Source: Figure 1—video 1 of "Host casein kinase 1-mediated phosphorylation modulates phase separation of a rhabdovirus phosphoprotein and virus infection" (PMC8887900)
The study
The authors work on barley yellow striate mosaic virus (BYSMV), a negative-sense RNA virus of cereals. They express its replication proteins (nucleoprotein N, phosphoprotein P, polymerase L) in plant cells, study how P is organised in cells and in vitro, and test whether a host kinase affects this.

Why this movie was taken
It is part of the first description of P in living cells. Epidermal cells of Nicotiana benthamiana leaves transiently express BYSMV P fused to GFP (green), delivered by agroinfiltration and imaged live by confocal microscopy 2 days later. Green reports where GFP-P is; there is no other marker. No drug treatment is mentioned for this movie. Single panel, labelled GFP-P. The printed clock runs from 0 to 4 min 55 s; the methods give 3–5 s between images for in vivo videos. Scale bar 20 µm. Whether frames are single planes or projections is not stated.

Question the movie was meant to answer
How is GFP-P distributed in these cells, and does its distribution change over a few minutes?

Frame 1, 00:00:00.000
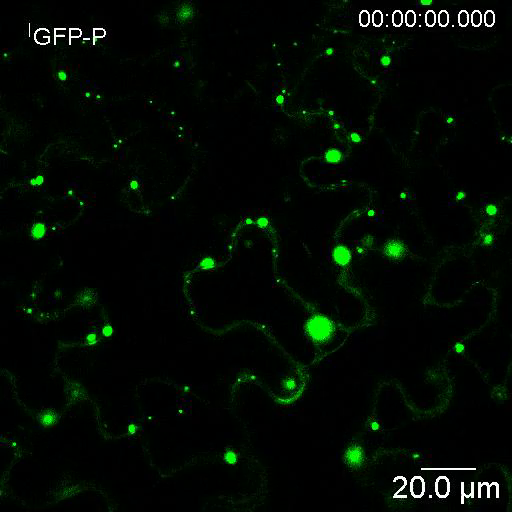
These are leaf epidermal pavement cells, in which a large central vacuole presses the cytoplasm into a thin layer along lobed walls. Actin-myosin streaming normally carries organelles and other bodies through that layer. The cells are making GFP-P without the rest of the virus. In rhabdoviruses generally, P links the polymerase L to the N-coated RNA and keeps new N soluble. It is typically multivalent, with oligomerising and disordered regions, and such proteins can concentrate into bodies without a membrane.

GFP-P is already split between two pools. A dilute pool faintly traces the wavy cortical cytoplasm, while a concentrated pool fills many discrete bodies, from specks near the resolution limit to spheres several micrometres wide. I call these P bodies for viral P; in earlier work GFP-P bodies lay beside, but separate from, the host's processing bodies (PMC7105381). Most lie along the cytoplasmic strips, several in close pairs, and the dark interiors fit vacuoles that exclude the protein. The largest, about 9–10 µm across, could be a very large P body or a nucleus; without a nuclear marker I can't tell, and saturation hides any internal structure.

Round shapes suggest surface tension, but one frame cannot separate liquid droplets from solid aggregates or P gathered on an organelle. The next minutes test whether bodies move, and whether touching ones fuse and round up or merely stick.

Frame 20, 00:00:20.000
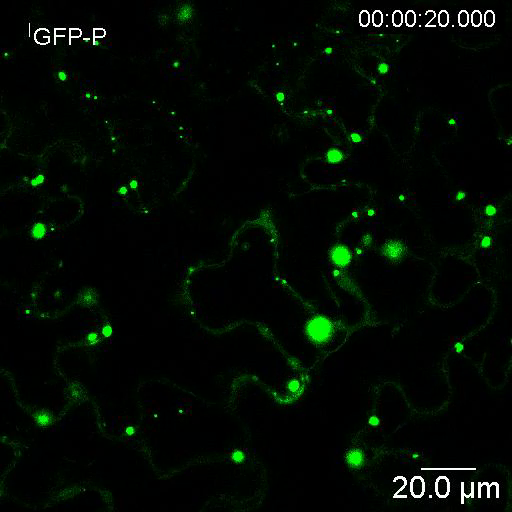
The cells are moving GFP-P bodies through the cortical cytoplasm, and individual bodies behave very differently. In the lobed central cell, a body several micrometres wide first creeps, then travels along the wall at roughly 1.5–2 µm/s, dims and disappears by 20 s. That speed and path fit actomyosin streaming, although without an actin marker or inhibitor this is inference. Elsewhere a second body arrives beside a stationary one, and a small one appears against a large sphere, so transport brings bodies close together.

The largest body barely moves, which suits either a nucleus or a bulky, anchored P body.

The pair at the lobe tip becomes one smaller body and then only diffuse cytoplasmic signal. Fusion would be expected to leave a larger body, so departure from focus is more likely, with dissolution not excluded. Other close pairs stay separate for 20 s, so contact has not yet revealed whether these bodies are liquid.

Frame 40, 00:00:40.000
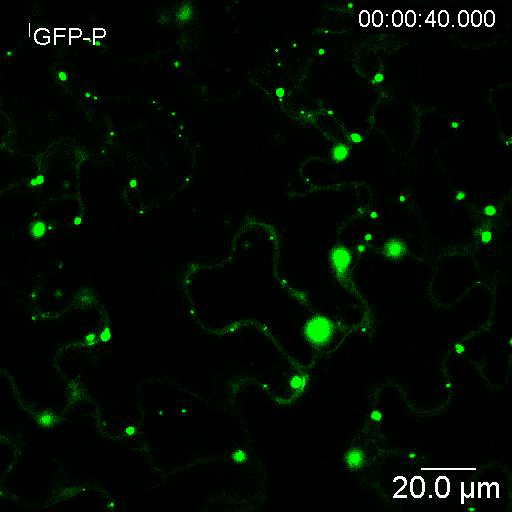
Two GFP-P bodies in neighbouring cytoplasm may now be coalescing, although they do not simply round up. A body about 2 µm wide, sitting just below a sphere of about 7 µm, reaches it between 25 and 30 s and the dark gap fills. By 35 s the joined outline has lengthened, from about 9.6 to 11.3 µm, with a waist between two lobes; by 40 s the lower lobe has dimmed into a tail, leaving a teardrop. A liquid pair should shorten steadily once bridged. Lengthening first suggests that streaming pulled on the pair, or that the small body overlapped the sphere and is now sliding away and out of focus. Saturation could hide a boundary, so fusion stays possible rather than shown. The doublet at the far-left wall stays double, so proximity alone does not guarantee fusion.

Streaming probably brings partners together and also takes them apart. One member of a close pair in the left part of the field leaves, blurs, and probably is the sharp body on a wall about 20 µm away by 40 s, averaging roughly 1 µm/s. Another body near the teardrop sharpens in place. Both favour movement through focus over dissolution for such disappearances. The largest body remains almost still.

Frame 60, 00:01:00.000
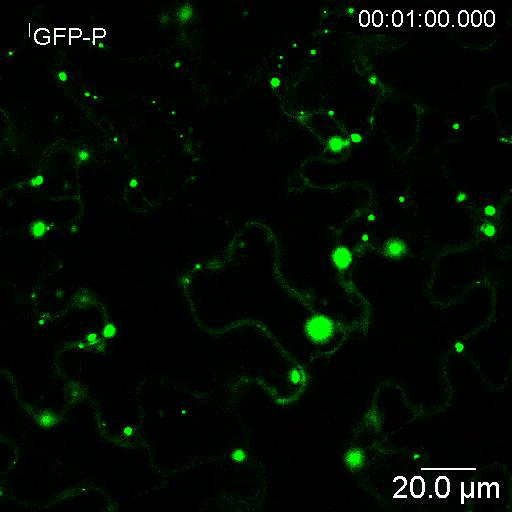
The teardrop rounds up, as a fused liquid drop would, but so would a sphere whose small neighbour had left. Its outline shortens from about 9.6 to 8 µm by 50 s and stays near 7.7 µm at 60 s, with only faint cytoplasm where its tail was. Surface tension can do this over tens of seconds, whereas a solid pair stuck together should stay elongated. However, the final shape is the slightly oval one the sphere had before contact, and a 2 µm partner would add only 1–2% to its area. Size therefore cannot tell fusion from departure out of focus.

Other pairs add mixed evidence. The body on the left that grew a small bump from 30 to 40 s is round again by about 50 s. In the far-left wall doublet, the smaller lobe blurs and the notch fills by 60 s, leaving one oval; a change of depth could do this without fusion.

In the upper cell, a sphere approaches its neighbour and a small body appears between them, leaving a narrow bridge by 60 s, not yet fusion. Other bodies blur or fade, probably carried out of focus by streaming, although dissolution remains possible.

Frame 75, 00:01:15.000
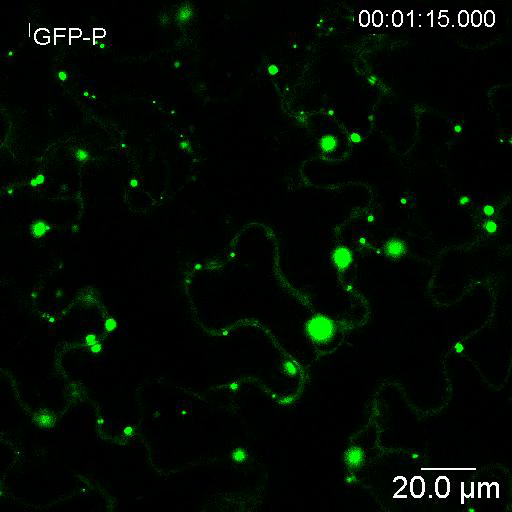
The upper cell's large P body has probably absorbed the small body beside it rather than joining its bigger neighbour. The small bridging body is gone by about 65 s, leaving the large one round. The two main bodies then drift from about 7.5 to 10 µm apart, centre to centre. A liquid drop would take up a small partner quickly, but the bridge could also have slipped out of focus. At the right, a small satellite likewise disappears against a body that is round by 75 s. Saturation prevents checking whether either body gained P.

The far-left wall doublet shows two lobes again, so its brief oval was not completed fusion. In the left cell, two bodies now touch without merging. Contact alone therefore does not ensure coalescence; a slow-merging surface or a depth offset could explain this.

Small bodies newly visible along the central cell's cortex probably arrived by streaming, although new condensation isn't excluded. The largest body remains almost still.

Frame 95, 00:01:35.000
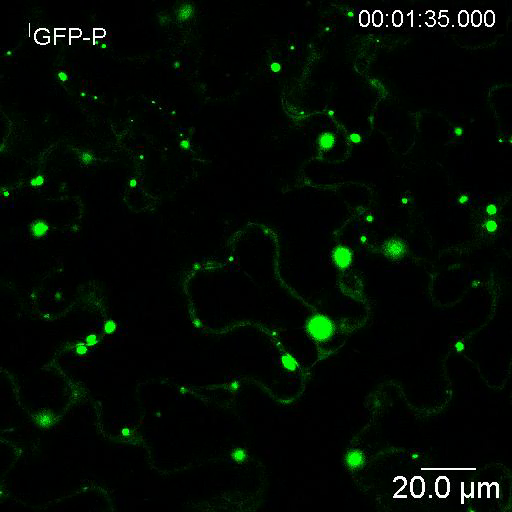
Contact between P bodies again proves reversible. In the left cell, the two touching bodies swivel past each other and part, from about 3 to 5 µm centre to centre, without merging or trailing a visible neck. They may have lain at different depths or in neighbouring cells on either side of a wall, so this does not exclude liquid behaviour. The far-left doublet also stays two-lobed. Next along that wall, a satellite that has crept in from about 5 µm away now sits against a 5 µm sphere as a bump, touching it for over 20 s without being taken up.

At the right, one body blurs by about 85–90 s and is sharp again in nearly the same place by 95 s. A brief focus excursion explains this more simply than dissolving and re-forming, so fading elsewhere need not mean P is dispersing.

Streaming is uneven. A small body in the lower cell drifts steadily about 8 µm to a cytoplasmic strand, roughly 0.4 µm/s. Another on the central cell's lower wall barely moves, then probably jumps about 7 µm within 5 s, as intermittent actomyosin transport would allow.

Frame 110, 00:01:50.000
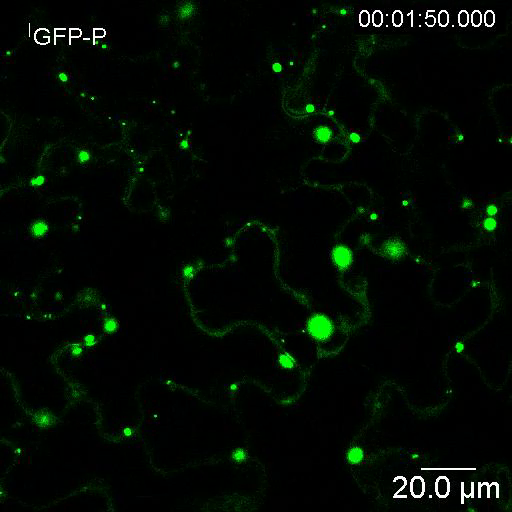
The cells are still streaming P bodies through the cortex, and no new fusion is convincing in these 15 s. A small body leaves the central cell's lower-left wall by 100 s as another appears about 17 µm along it, at the lobe corner. If it is the same body, it moved at more than 3 µm/s, which plant myosin XI could support. That corner is empty by 105 s, yet holds a brighter body about 4 µm wide by 110 s. Delivery or a focus shift explains this better than such rapid condensation.

In the upper cell, a body brightens near the large sphere and creeps about 3 µm along the strand, while the sphere drifts farther from its earlier neighbour, to about 12 µm. In the left cell, the parted bodies reach about 6 µm apart. At the right, two bodies close from about 6 to 5 µm without clearly merging, so they offer a fusion test. The far-left doublet stays two-lobed, and the largest body remains anchored.

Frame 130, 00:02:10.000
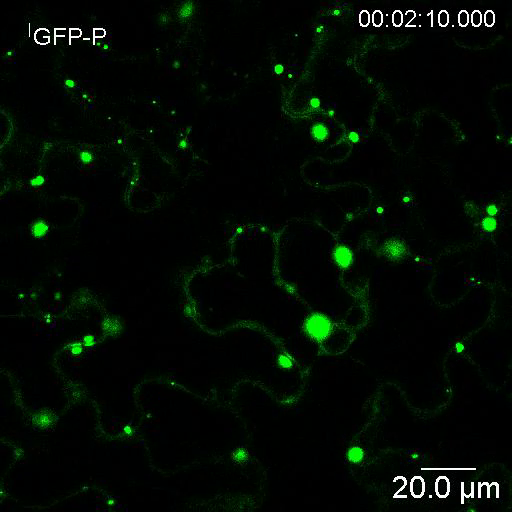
The cells keep redistributing existing P bodies, and no pair convincingly fuses. The soft-edged body at the central cell's lobe corner moves about 15 µm down the wall in 20 s, faster at first (roughly 0.9 µm/s) and then slower, dimming as it goes. Because it can be followed continuously, its loss from the corner is transport, probably actomyosin-driven, with the dimming most simply a change of depth.

Two other bodies fade almost in place. In the left cell, the 5 µm body beside the former pair spreads into a haze by 2:10, and at the right a body beside the two proposed as a fusion test dims to a faint disc. Both widen as they dim, as sinking out of focus would make them, whereas a dissolving drop should shrink; loss of P is still not excluded.

The two bodies of that fusion test remain separate, about 5 µm apart, and the far-left doublet persists. These pairs may be at different depths or separated by cytoplasm or a wall, or their surfaces may merge slowly.

Cytoplasmic strands now stand out around a dark pocket beside the largest body. Nuclei are often held in such strands in plant cells, but a large P body could lie there too, so its identity remains open.

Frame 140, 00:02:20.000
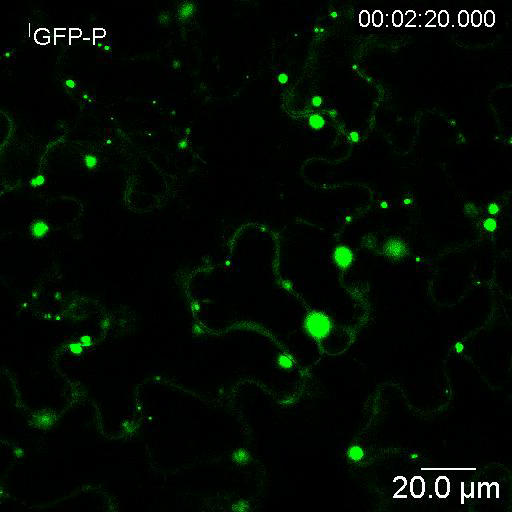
The cells bring P bodies together again, still without a convincing fusion. In the upper cell area, the large sphere closes on the smaller body from about 11 to 7.5 µm centre to centre, slowing slightly. Two faint parallel lines of cytoplasm now run between them. These probably belong to adjacent cells on either side of a wall, which would make fusion impossible however liquid the bodies are. In the left cell, the pair that parted is nearly touching again (about 5.5 to 4.5 µm), whereas the pair at the right stays separate at 5–6 µm.

Transport remains intermittent. A small body on the central cell's upper lobe probably jumps about 12 µm along the wall within 5 s, over 2 µm/s, then pauses. The soft body farther down that wall gives way to two smaller ones; arrival or a focus change is as likely as splitting. Other bodies fade or appear, most simply through depth changes.

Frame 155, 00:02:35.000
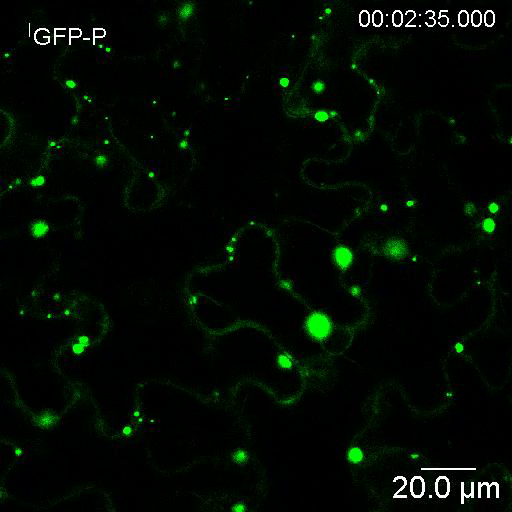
The cells keep shuttling small P bodies, and bodies brought together still do not convincingly fuse. Along the central cell's upper lobe, a small body stays on the wall while others join it between 25 and 30 s past the second minute. By 2:35 they form a row spaced about 3–4 µm apart, each still distinct. Streaming probably delivered them, with a local slowdown or anchor holding them, although condensation or a focus shift could contribute.

In the upper-left cell, a thin cytoplasmic strand comes into view and a small body probably travels back along it, about 8 µm in 10 s. This suits transport on actin, which commonly runs through such strands.

In the upper cell, the approach reverses: the two bodies separate from about 7.5 to 11 µm. The larger now looks smaller and oval beside the strand, more likely from a depth change or deformation than loss of P. The left cell's pair closes to about 3.5 µm and touches with two lobes still visible, offering another fusion test.

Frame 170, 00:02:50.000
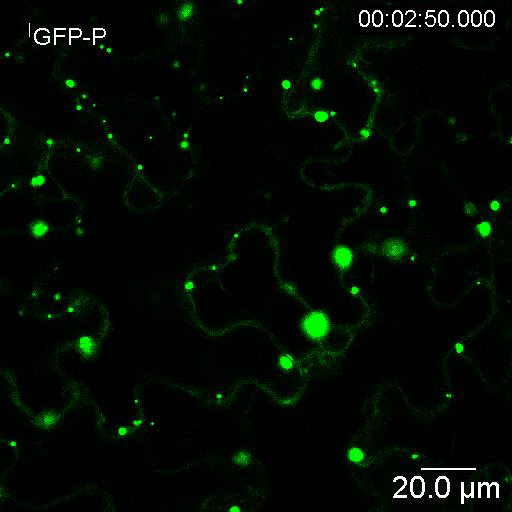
The left cell's pair of P bodies has moved from contact toward a possible merger. Two lobes are distinct until 2:40, the notch between them fills by 2:45, and one compact outline remains at 2:50. Liquid droplets would join this way within seconds, but the lower part now blurs while the upper stays sharp, so the bodies may instead be sliding over each other in depth. A single outline that persists and rounds would support fusion.

At the right, the other test pair moves apart, from about 6.5 to 9.5 µm, without having joined.

The row on the central cell's upper lobe disperses, so those bodies were only held up briefly in streaming cytoplasm. Lower on that wall, a body brightens by 2:45, probably by arriving or entering focus, then climbs about 5 µm in 5 s, a speed compatible with actomyosin transport.

In the upper-left cell, the cytoplasm reshapes as well: a small body shifts about 5 µm, and two strands now converge at it. The protein thus rides in a layer that is itself being remodelled.

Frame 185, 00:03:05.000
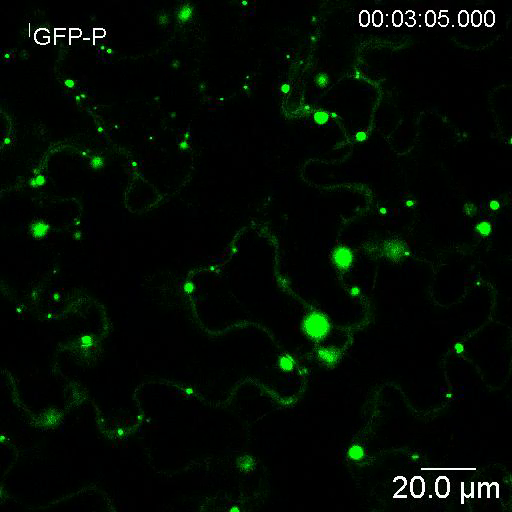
The left cell's P bodies probably did not fuse: instead of rounding into one larger drop, the merged outline resolves by 3:00 into a small sharp upper body above a spreading haze, and stays so at 3:05. My earlier possible merger is therefore better read as two bodies sliding past each other in depth. Dispersal of the lower one is possible but less likely.

Beside the anchored largest body, cytoplasm that was a diffuse mesh brightens in place over about 10–15 s into a soft-edged mass roughly 8 µm wide. Streaming probably brought cytoplasm and a slightly out-of-focus body there; new condensation isn't excluded, but no sharp droplet forms.

On the central cell's lower wall, one body creeps about 2 µm until 3:00, then covers about 7 µm within 5 s, as intermittent actomyosin transport would allow. In the upper-left cell, the strands that converged rearrange into an arch leading to a soft body that brightens nearly in place, so cytoplasmic remodelling continues to reposition P.

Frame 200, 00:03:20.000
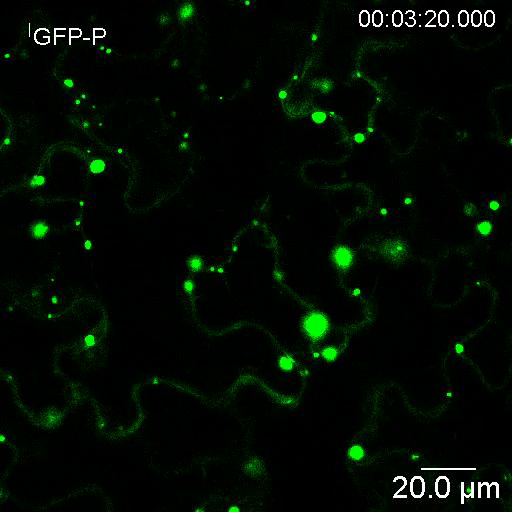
The cells are carrying larger GFP-P bodies into focus at several sites, mostly without fusion. Beside the largest body, the soft mass resolves by 3:15 into a sharp sphere about 5 µm wide with a small body next to it. My earlier picture of gathered diffuse cytoplasm thus gives way to a P body entering focus. Likewise, the upper-left cell's soft body sharpens, looks lobed at 3:10 and is nearly round, about 5 µm wide, by 3:20. It may have absorbed a small neighbour, but a depth change alone could explain this.

Outside the central lobe's corner, a haze at 3:15 gives way within 5 s to a sharp body about 7 µm away, more consistent with streaming than such rapid condensation.

On the central cell's lower wall, the small body that had just run fast does not stop but settles to a steady 0.7–1 µm/s, covering about 13 µm between 3:05 and 3:20. Continuous travel at this pace fits cargo carried by streaming cytoplasm. The upper-left strand loop opens as its cross-strand disappears, so the cytoplasm is still remodelling. The far-left doublet does not round up.

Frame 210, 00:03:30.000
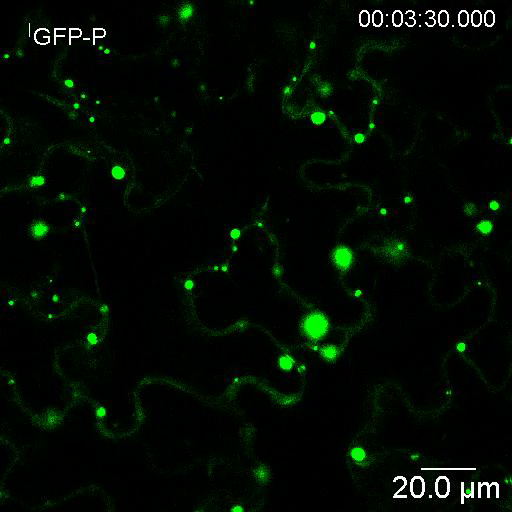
The cells are moving even large P bodies quickly, and one slides past a small neighbour without taking it up. The soft body at the central cell's lobe corner is gone by 3:25, when a sharp one touches a small body about 14 µm farther along the wall. If this is the same body, it averaged nearly 3 µm/s, then slowed to about 1 µm/s. By 3:30 they are separate, while the small one stays put, probably anchored or at another depth. Brief contact again fails to cause fusion.

In the upper-left cell, the sphere that recently came into focus creeps about 2 µm, then covers nearly 6 µm in 5 s and remains round, so this body, unlike the largest, is mobile. A small body near it probably travels the opposite way, which suits separate actin tracks better than bulk flow. An oval body also leaves its thin strand as a dimmer one appears about 23 µm away at the strand's far end; myosin XI could move it that fast, but a focus change is also possible.

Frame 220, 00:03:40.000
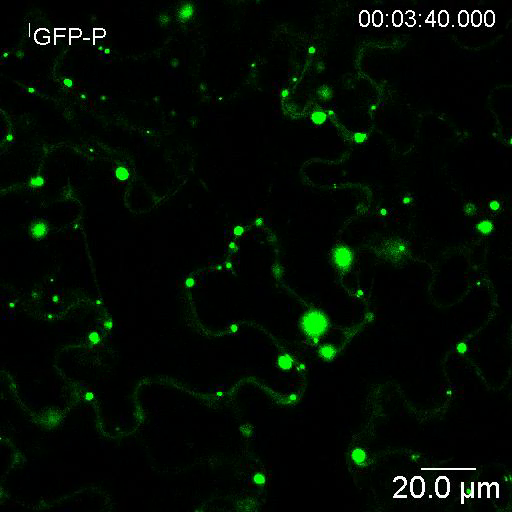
The cells are still carrying P bodies in different directions, creating three new encounters but no proven fusion. In the left cell, a small body comes down the wall toward the one left after the earlier near-merger, closing steadily from about 11.5 to 7 µm centre to centre. At the upper right, a small body about 6 µm from a larger one is gone by 3:40, while the larger gains a bulge on the side facing it and lengthens from about 3.5 to 4.6 µm. First contact explains this best; rounding with some growth would favour fusion.

Beside the largest body, a speck leaves the soft sphere it had touched and heads for the largest body instead, from about 8 to under 6 µm from its centre, reaching the edge at 3:40. This is a test of that body's identity, because a nuclear envelope should keep out a cytoplasmic drop.

In the lower-left cell, a body covers about 5 µm by 3:35, then only 2 µm, as intermittent actomyosin transport would allow. The upper-left cluster scatters after 3:35, too fast to match individuals.

At the bottom, one body sharpens as its neighbour blurs. A whole-sample focus drift would not readily do this unless they lie at different depths, so independent movement in depth is likely.

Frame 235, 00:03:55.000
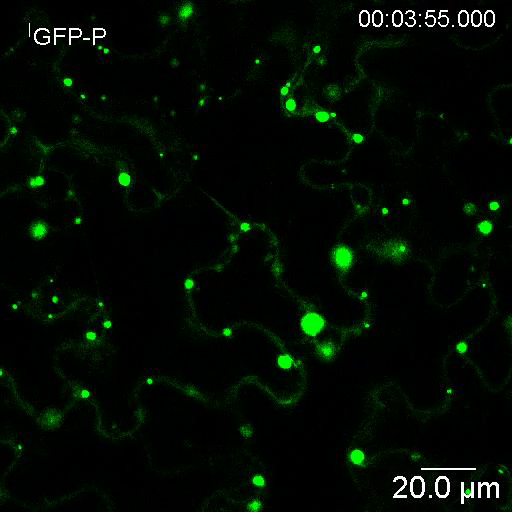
A speck joins the largest body in the clearest fusion-like sequence here. The speck at its edge becomes a pointed tip by 3:45, a blunt point at 3:50 and a slight bump at 3:55, shortening at each step as a liquid pair should. Real fusion would favour a giant GFP-P body over a nucleus. The largest body also shifts about 1 µm and its outline narrows from about 9.5 to 8.3 µm as its edge sharpens, so it is changing depth, and the speck could instead be sliding over it. Its softer neighbour blurs.

At the upper right, the bulged body is compact again by 3:55 but no larger than before contact, so uptake is not shown. The left cell's approaching pair stalls about 7 µm apart. The far-left doublet stays lobed.

The cytoplasm is being remodelled too. A thin strand becomes visible by 3:45 between the upper-left cytoplasm and the central lobe's tip, then sharpens; it may be transvacuolar, although growth and a change of depth look the same. Below it, a body on the lobe wall gives way by 3:45 to a larger-looking one about 5 µm off the wall, beside a short spur, gone by 3:50, probably carried along the spur. In the upper cell, a body about 4 µm wide appears by 3:50, more likely delivered than condensed.

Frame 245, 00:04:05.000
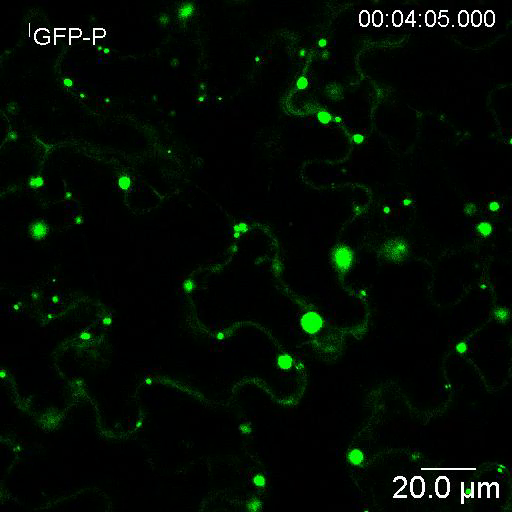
The cells gather several P bodies at the central lobe's tip without merging them, while pulling a larger body along a strand in the upper cell. Small bodies on the lobe wall draw up beside the one at the tip by 4:00, and at least three remain distinct at 4:05. Streaming probably delivered them to a local hold-up, and this is a new fusion test. The strand meeting that tip fades, so it retracted or changed depth.

The largest body loses the last of its bump and is a smooth, sharp-edged circle by 4:00, completing the rounding expected if it took up the speck. Its outline keeps narrowing, to about 8 µm, which fusion cannot explain; a change of depth can. Its soft neighbour gives way to a cytoplasmic mesh, consistent with leaving focus.

In the upper cell, one body near the strand's bend moves about 2 µm by 4:00, then about 6 µm in the next 5 s, as intermittent actomyosin transport would allow. Its smaller neighbour disappears by 4:00: it may have fused, but a small body newly visible farther up the strand and a transient soft one outside the bend offer escape routes. The satellite beside the large sphere separates slightly, from about 4 to 5 µm.

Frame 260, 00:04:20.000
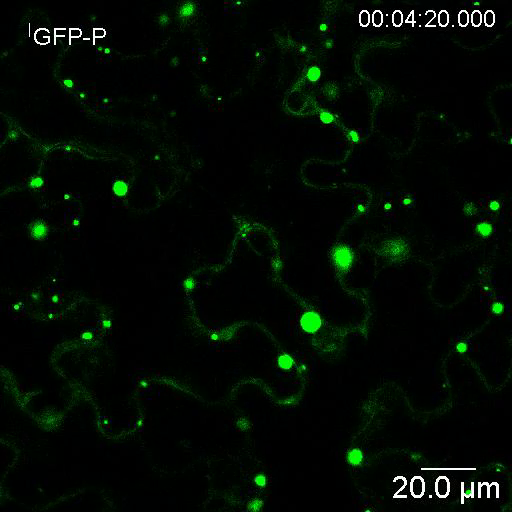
The lobe-tip gathering breaks up instead of fusing. The cells pack those P bodies more tightly by 4:10, but by 4:15 only small specks remain, and by 4:20 a fine cytoplasmic mesh. No larger drop is left, so streaming or a depth change probably removed them; dispersal into the cytoplasm cannot be excluded. At 4:10 the strand meeting that tip briefly brightens over about 6 µm. P-containing cytoplasm may have passed along it, or that stretch entered focus.

In the upper cell, the strand's larger body moves about 5 µm by 4:10, then almost stops, again suggesting intermittent actomyosin transport. The bend it leaves opens by 4:15 into a cytoplasmic ring around a dark pocket, probably vacuole, so the cytoplasm is reshaping too. The large sphere's satellite disappears between 4:15 and 4:20 as the next body along the wall looks oval. Capture is possible, but overlap or focus loss would look similar.

The largest body moves little but shows its smallest outline, about 7.5 µm, probably a different depth of the same sphere. The far-left doublet stays elongated.

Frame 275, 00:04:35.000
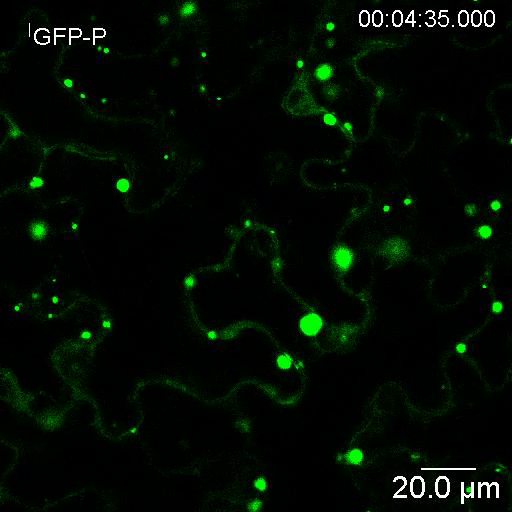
The lobe-tip gathering was probably carried away or moved in depth rather than dissolved. Its last specks give way to diffuse cytoplasm by 4:25, but a soft body appears at the tip by 4:30 and is sharp at 4:35, with another farther along the lobe. Re-condensation cannot be excluded, but streaming and refocusing explain this more simply.

In the upper cell, the oval body resolves into two lobes by 4:25, so its shape reflected overlap or incomplete contact, not completed capture of a satellite. Only one compact body is obvious at 4:35, now about 7 µm from the sphere instead of 12 µm; the other may have fused or left focus.

The strand's larger body stays put until 4:30, then shifts nearly 4 µm in 5 s, again fitting intermittent actomyosin transport. The cytoplasmic ring below it narrows and reshapes around its dark pocket, so the cytoplasm carrying P keeps remodelling. The largest body shifts by about 1 µm and its outline widens again to about 8 µm, so its narrowing was reversible, as a change of depth would be and loss of P need not be.

